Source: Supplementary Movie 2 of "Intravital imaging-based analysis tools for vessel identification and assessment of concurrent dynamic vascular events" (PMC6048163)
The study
The authors image blood vessels in the ear skin (dermis) of living, anaesthetised mice without surgery. They develop ways to tell vessel types apart and to measure vessel diameter, leakage and blood flow after substances are injected into the skin.

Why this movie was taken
It is part of the basic description of the ear vessel network, with no agonist injected into the skin. The mouse is apparently wild-type C57BL/6 (the caption does not state the genotype). A bolus of 2000 kDa FITC-Dextran, a large fluorescent tracer carried in the blood, is injected through a cannula in the tail vein; white shows this dextran. Single-photon imaging without a pinhole captures a wide focal depth. There is a single panel, recorded at 1 s per frame for 100 s. An arrow in the movie marks the time of injection. No scale bar or clock is visible in the two frames checked.

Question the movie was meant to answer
How does the injected dye distribute through the vessel network over time, and can this help tell vessel types apart?

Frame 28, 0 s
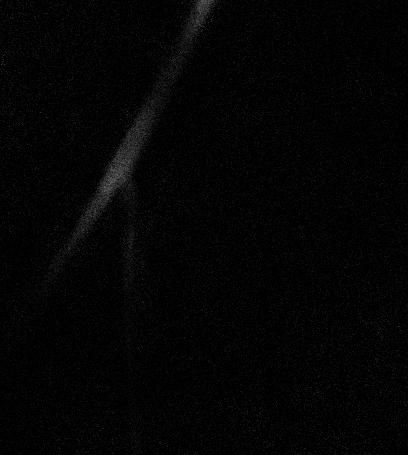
The mouse ear dermis is fed by arteries that branch into arterioles, then capillaries, where most exchange occurs, and blood returns through postcapillary venules and wider veins. Endothelium lines every vessel, and smooth muscle around the arterioles sets how much flow each branch receives. A bolus from the tail vein must pass through the right heart, lungs and left heart before it reaches the ear, so arteries should fill first and veins last. The 2000 kDa dextran is large enough to stay mostly in the plasma when the endothelial barrier is intact. With no agonist given, its arrival order should therefore report blood transit rather than leakage.

The dilute front of the bolus is now entering an artery and dividing at its branch point: only one vessel and its thinner side branch carry weak signal, fading along both daughters. Before this, no vessel was labelled, even while the injection marker was shown for seven frames, and signal first rose in the main vessel one frame ago. Leftover tracer or wall autofluorescence therefore cannot explain it, and the trip through heart and lungs took no more than about 8 s from the marker's appearance. The dark surroundings mean unlabelled plasma, not absent vessels; later filling elsewhere would support the arterial reading. Frames are 1 s apart according to the recording details, so the labelled times overstate elapsed time about 1.4-fold.

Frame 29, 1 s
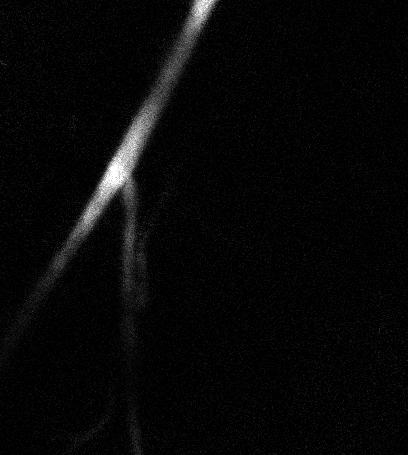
The first-pass bolus is now pouring into the artery, with plasma dextran rising steeply within a second in the main vessel and its side branch. Finer vessels begin to appear, with a faint strand beside the side branch and a thin curved one farther along it. These are probably smaller arterioles receiving the more dilute leading edge, although their connections are not resolved.

The rest of the bed remains dark, so tracer has not detectably reached the capillaries or veins, which strengthens the arterial reading. Beyond the fork, successively more distant stretches of both daughters reach the same signal later, as a front moving away from the fork should. Before the fork the order is less clean: the main vessel is brightest at the fork and dimmer just before it in both frames, so differences in depth or lumen thickness probably contribute too. No haze spreads around the vessels, as expected while the dextran stays in the plasma.

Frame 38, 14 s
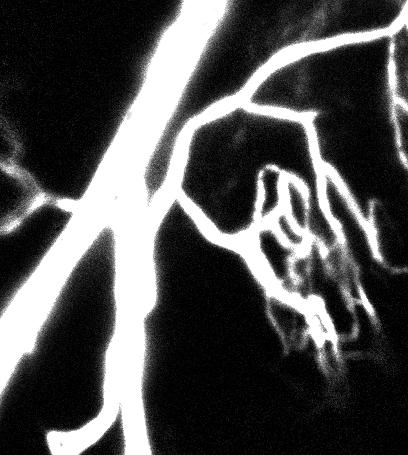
The bolus is now moving through the arterial tree into the capillaries. Plasma dextran floods the main artery and side branch by 4 s, and it already shows faintly at about 3 s in the branching arterioles beyond them. It reaches the capillary loops faintly by 6 to 7 s and fills much of that plexus by 12 to 14 s. The faint strand beside the side branch proves to be an arteriole feeding this network, supporting my earlier guess. A branch on the artery's opposite side fills later too. This proximal-to-distal order gives the flow direction and strongly supports an arterial identity. The delay probably reflects longer paths and slower flow in narrow vessels, plus low signal from thin lumens.

Some fine vessels look beaded, probably because red cells exclude dextran and interrupt the plasma column. The arteries' apparent widening and soft halo are better explained by saturation and out-of-focus light than by dilation or leakage. No wide vein has clearly filled, so venous return remains undetected here.

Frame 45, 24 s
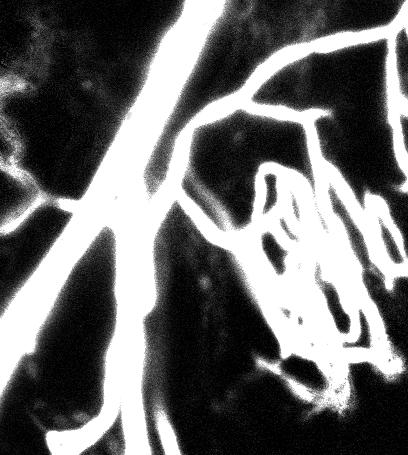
The bolus now appears to be crossing the capillaries and starting its venous return. The capillary plexus fills from its arteriolar ends outward: by 18 s dextran is reaching its far edge, by 21 s the mesh is nearly solid, and neighbouring loops and the branch on the artery's opposite side fill further. The beaded capillaries become continuous, probably because richer plasma and blur hide the red-cell gaps.

The first candidate venules light up late. One beside the arterial side branch shows faintly at 17 to 18 s, then brightens and its leading edge advances back toward the fork, opposite to arterial flow. Another emerges at about 18 to 19 s alongside the arteriole feeding the plexus, probably draining it. Paired vessels that fill some 12 to 13 one-second frames after the artery fit veins, though the connections are unresolved. They are still dim over most of their length, as expected when labelled blood mixes with unlabelled blood from slower paths.

Sharp dark gaps persist within the plexus, so saturation and overlapping capillaries explain its solid look better than leakage.

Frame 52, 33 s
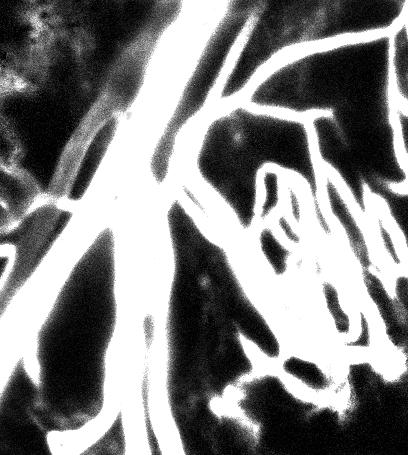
Venous return is now unmistakable: dextran that has crossed the capillaries is collecting in veins. The venule beside the arterial side branch fills back to the fork by about 29 to 31 s. Its stretch nearest the fork brightens slightly ahead of its middle, so a second input probably joins there, perhaps the venule paired with the plexus's feeding arteriole, which becomes almost as bright. These filling companions, rather than dilation, make the side branch and the feeding arteriole look thicker.

A wide vessel on the artery's other side emerges only at 25 to 26 s and stays dim at 33 s. Its lateness, width and course beside the artery fit a collecting vein, probably still diluted by unlabelled blood. Its uneven lengthwise lanes suggest laminar streams from different tributaries that have not yet mixed. A narrower vessel across the artery follows similar timing and is probably another venule.

The arterial side meanwhile changes the other way. The glow flanking the saturated artery and its side branch sinks to a low at about 28 s, as if the first pass were tailing off, then climbs again by 31 to 33 s. Dextran also reaches slower capillaries: beyond the plexus, a faint strand at 25 to 26 s becomes a bright cluster. No growing leak is evident.

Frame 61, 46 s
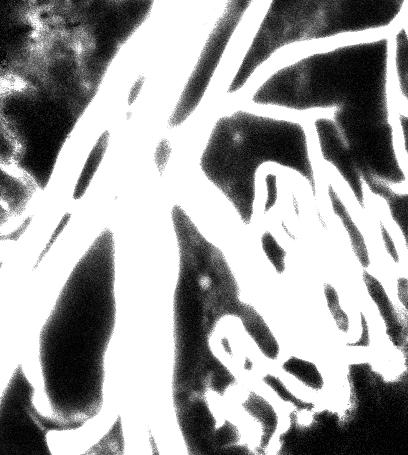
The venous side now catches up with the arterial side as dextran-rich blood replaces the unlabelled blood in the collecting vein. That wide vein brightens sharply between 35 and 40 s, its middle stretch ahead of the segment beside the artery's continuation past the fork, and is almost saturated by 42 s. Uneven filling fits tributaries delivering labelled blood at different times. Its lanes disappear, but saturation means this cannot prove that the streams have mixed. The narrower venule across the artery fills too, so brightness no longer separates veins from arteries; arrival time does.

The arterial side reaches a second peak at 35 to 36 s, about 15 one-second frames after its first. Recirculating dextran, or a second push from the cannula, would each explain it.

The slowest capillaries are still filling. Beyond the plexus, a short stub lengthens until 38 s, then becomes a hairpin loop by 40 to 42 s, and further branches appear below it by 46 s. This is plasma entering existing capillaries, not vessel growth. A small curved vessel leaving beside the artery's continuation fills at 35 s as two swellings split by a pinch at one fixed spot, which widens until the column is continuous by 42 to 46 s.

A faint haze rises between vessels near the new loop; out-of-focus light probably explains it, though slight leakage cannot be excluded.

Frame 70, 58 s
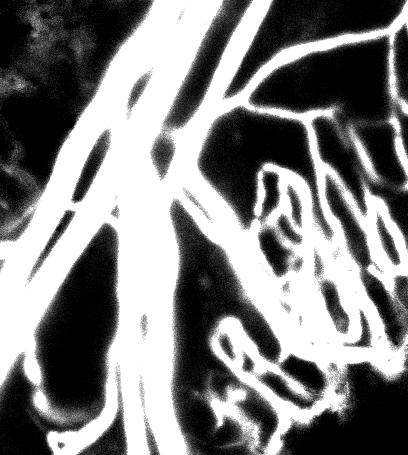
The clearest real change is a switch in one capillary path. Beyond the tip of the fine branch off the upper arteriole, dextran enters a segment at 49 to 50 s and advances along it toward a neighbouring curved capillary. A dark gap crosses the branch just before that tip at 50 s and is gone a second later, probably a blood cell passing. The curved capillary fades by 51 s and is faintly visible again by 58 s, as the new segment reaches it. This suggests that flow was intermittent or redirected between two supplies, though a slight focus shift could contribute.

The whole field also dims in steps between 49 and 56 s, but this cannot be read as the bolus passing. Vessel-free tissue falls below its level before injection, down to zero, so the detector's black level was probably lowered. Arterioles and capillaries therefore look narrower without constriction, and beads reappear in the capillary loops partly because weak signal is cut off. A dark seam now separates the plexus's feeding arteriole from its venule, confirming two vessels. Some true dilution may be hidden in the same interval. The wide vein stays saturated, so venous clearance cannot be read.

The haze between vessels is cut by the same setting, so its loss neither supports nor excludes leakage.

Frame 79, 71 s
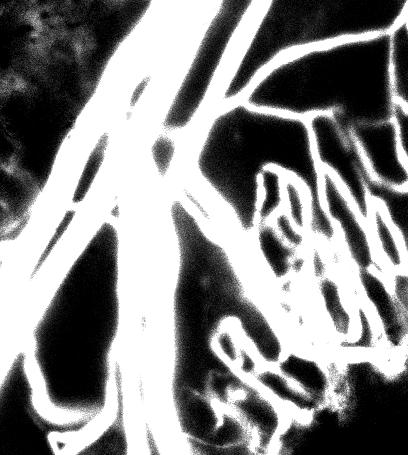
The arterial side has settled into a plateau: at an unchanged display level, arterioles and the arteries' edges hold steady from 58 to 71 s, as expected once dextran mixes and recirculates. The clearest change is local, in the small curved vessel bridging two large vessel pairs. The pinch that split its plasma column as it first filled had returned at the same spot and is sharp at 58 to 61 s. It opens within one frame at about 62 s, the limb is smooth by 65 s, and labelled plasma then brightens the curve toward the far limb. Because the pinch recurs in one place, a passing red-cell train fits poorly. A lodged cell that let go, or a local contraction that relaxed, would each explain it; without labelled cells or wall I cannot choose.

The curved capillary that faded near the fine branch refills through the newly opened segment and is continuous by 71 s, which supports intermittent capillary perfusion over a focus shift. The seams between the large venous and arterial vessels narrow slightly, while the arteries' own edges do not, so dextran is probably still rising on the venous side; saturation hides the amount. Most tissue gaps are dark, so there is no clear leakage.

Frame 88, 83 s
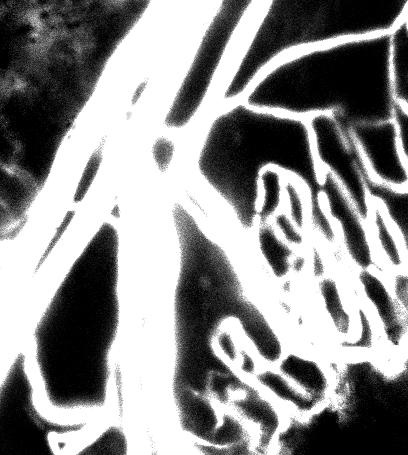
Blood cells appear to be travelling through the capillaries in single file, displacing plasma across the whole lumen as they pass. A dark gap moves on in each of four successive frames: it sits where the fine branch leaves its parent vessel at 79 s, midway along that branch at 81 s, in the descending capillary above its split at 82 s, and in one daughter just below the split at 83 s. This is most simply one cell or cluster, running away from the arterial side and taking one of two paths, consistent with arteriole-to-capillary flow. The near-complete break suggests a white cell squeezing through or a tight red-cell group, since either excludes dextran. One frame per second cannot prove identity, and separate cells remain possible. A fixed constriction fits poorly because the capillary reopens behind the gap.

The curved bridging vessel is now filled along its whole length, so its recovery holds. Arterioles and arterial edges keep their plateau. Beside the veins and venules, however, a diffuse haze builds while the gap between artery and side branch stays dark. Rising venous dextran seen out of focus probably explains most of it, but saturation hides the venous level and slow seepage cannot be excluded.

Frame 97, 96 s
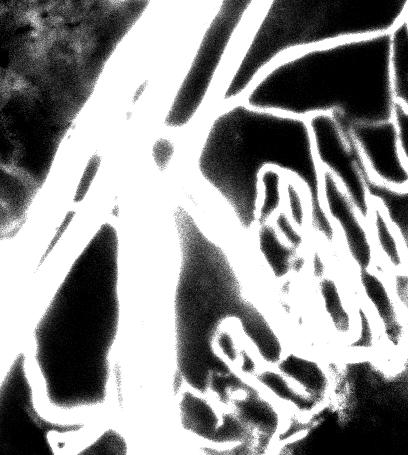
Capillary perfusion is being redistributed locally while the arterial side stays at its plateau. Beside the venule that accompanies the arterial side branch, a short branched capillary that held a weak plasma column fades out by 92 s. At 93 s it fills abruptly with dextran, starting at the large vessel's edge, and by 96 s it forms a bright, continuous path toward the late-filling tangle. Plasma therefore enters from that edge, but whether it comes from the venule or from an arteriole crossing it is unresolved. Beyond the tangle, a second branch also appears by 93 to 96 s. Neighbouring loops keep their shape and sharpness, so a focus shift fits poorly. Probably a blood-cell plug cleared or the pressure balance changed, letting labelled plasma enter a poorly perfused path. Whether the two branches connect is unresolved.

In the descending capillary, the dark gap is gone by 85 s and the column is continuous in the later frames, supporting a passing cell or cluster rather than a fixed constriction. The haze beside the venous vessels keeps growing and now reaches the middle of the gap between the side branch's venule and the plexus, without a leakage focus.

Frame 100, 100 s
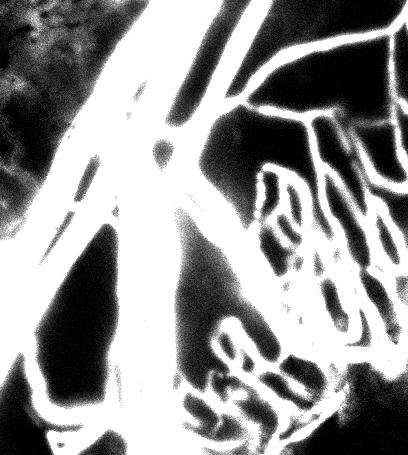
Labelled plasma keeps spreading into the poorly perfused paths around the late-filling tangle. In the branch beyond it, dextran advances over 97 to 100 s from the tangle side toward the far end of the plexus. This leading edge gives that branch a filling direction. The short branched capillary beside the side branch's venule also brightens farther into the tangle, and a thin curved strand next to it becomes clearer. Vessel growth is far too slow to explain this; plasma is probably entering existing capillaries after a blood-cell plug cleared or local resistance changed.

Elsewhere, one limb of a plexus loop is beaded at 100 s, as it has been on and off, and a gap reappears where the fine branch leaves its parent, consistent with more blood cells passing.

The large vessels remain saturated. The haze beside the veins and venules is at its strongest since 58 s, while the gap between artery and side branch is still almost dark. It has no bright focus, so venous dextran or deeper vessels seen out of focus probably produce it, but slow leakage is not ruled out. Vessel types are thus best separated by first-pass arrival order, although very late filling can also mark intermittently perfused capillaries.

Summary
The ear dermis is perfused in series: arteries divide into arterioles, which feed capillary loops that drain into venules and wider veins. The dextran bolus labelled plasma in that order. It entered one artery and its side branch at 0 to 1 s, reached branching arterioles by 3 s, and filled much of the capillary plexus at 12 to 14 s. Venules running alongside arterial branches first showed at 17 to 19 s and were bright by about 31 s. The wide collecting vein appeared at 25 to 26 s, with uneven lanes suggesting unmixed tributary streams, and was nearly saturated by 42 s. These are labelled times; at the stated 1 s per frame, elapsed times are about 1.4 times shorter, so first venules followed the artery by about 12 s and the wide vein by about 18 s.

The arterial side dipped at about 28 s and peaked again at 35 to 36 s, as recirculation or a second push would do. The dimming at 49 to 56 s mainly reflects a detector change, since vessel-free tissue fell below its pre-injection level. Afterwards the arterial side held a plateau. Capillary flow stayed uneven: a gap moved through plasma columns, probably a passing blood cell, and plasma entered poorly perfused branches as late as 90 to 100 s. No leakage focus appeared, but a diffuse haze grew beside the veins and venules after 58 s. Out-of-focus venous light probably explains it; slow leakage is not excluded.

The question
The movie answers this partly. It shows distribution clearly: dextran travels from artery (0 to 4 s) through capillaries (6 to 24 s) to venules and the collecting vein (17 to 42 s). First-pass arrival time therefore separates arterial from venous vessels here. At 24 s the arterial tree is bright while its venous companions are mostly dim or dark; by 46 s both sides are saturated and brightness no longer distinguishes them.

Arrival time alone is not sufficient. Some capillaries filled after the veins, so branching, calibre and flow direction are also needed. No wall marker confirms vessel identity, many connections are unresolved, and this is one field and one injection.

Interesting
1. Capillaries between the side branch's venule and the plexus gained plasma at 90 to 100 s, long after their neighbours. One filled from the large vessel's edge inward. Local perfusion may switch as cell plugs clear or arteriolar tone changes. I am fairly confident of the refilling, but not its cause. Labelled red cells, white cells and smooth muscle, imaged faster and for longer, would test it.

2. The curved bridging vessel was pinched at one fixed spot when it first filled at 35 s and again up to 61 s, then opened within a frame. A fixed, recurring pinch suggests a lodged cell or a contractile cell rather than passing red cells. My confidence in either is low. Labelling leukocytes, pericytes and endothelium would separate them.

3. Venules run beside arterial branches, and the distal part of one filled against arterial flow. In other tissues, countercurrent pairs exchange heat, so this layout may help the ear conserve it. The pairing is likely real; its function is a guess. Tracked red cells would confirm flow directions, and thermal imaging during cooling and warming would test heat exchange.

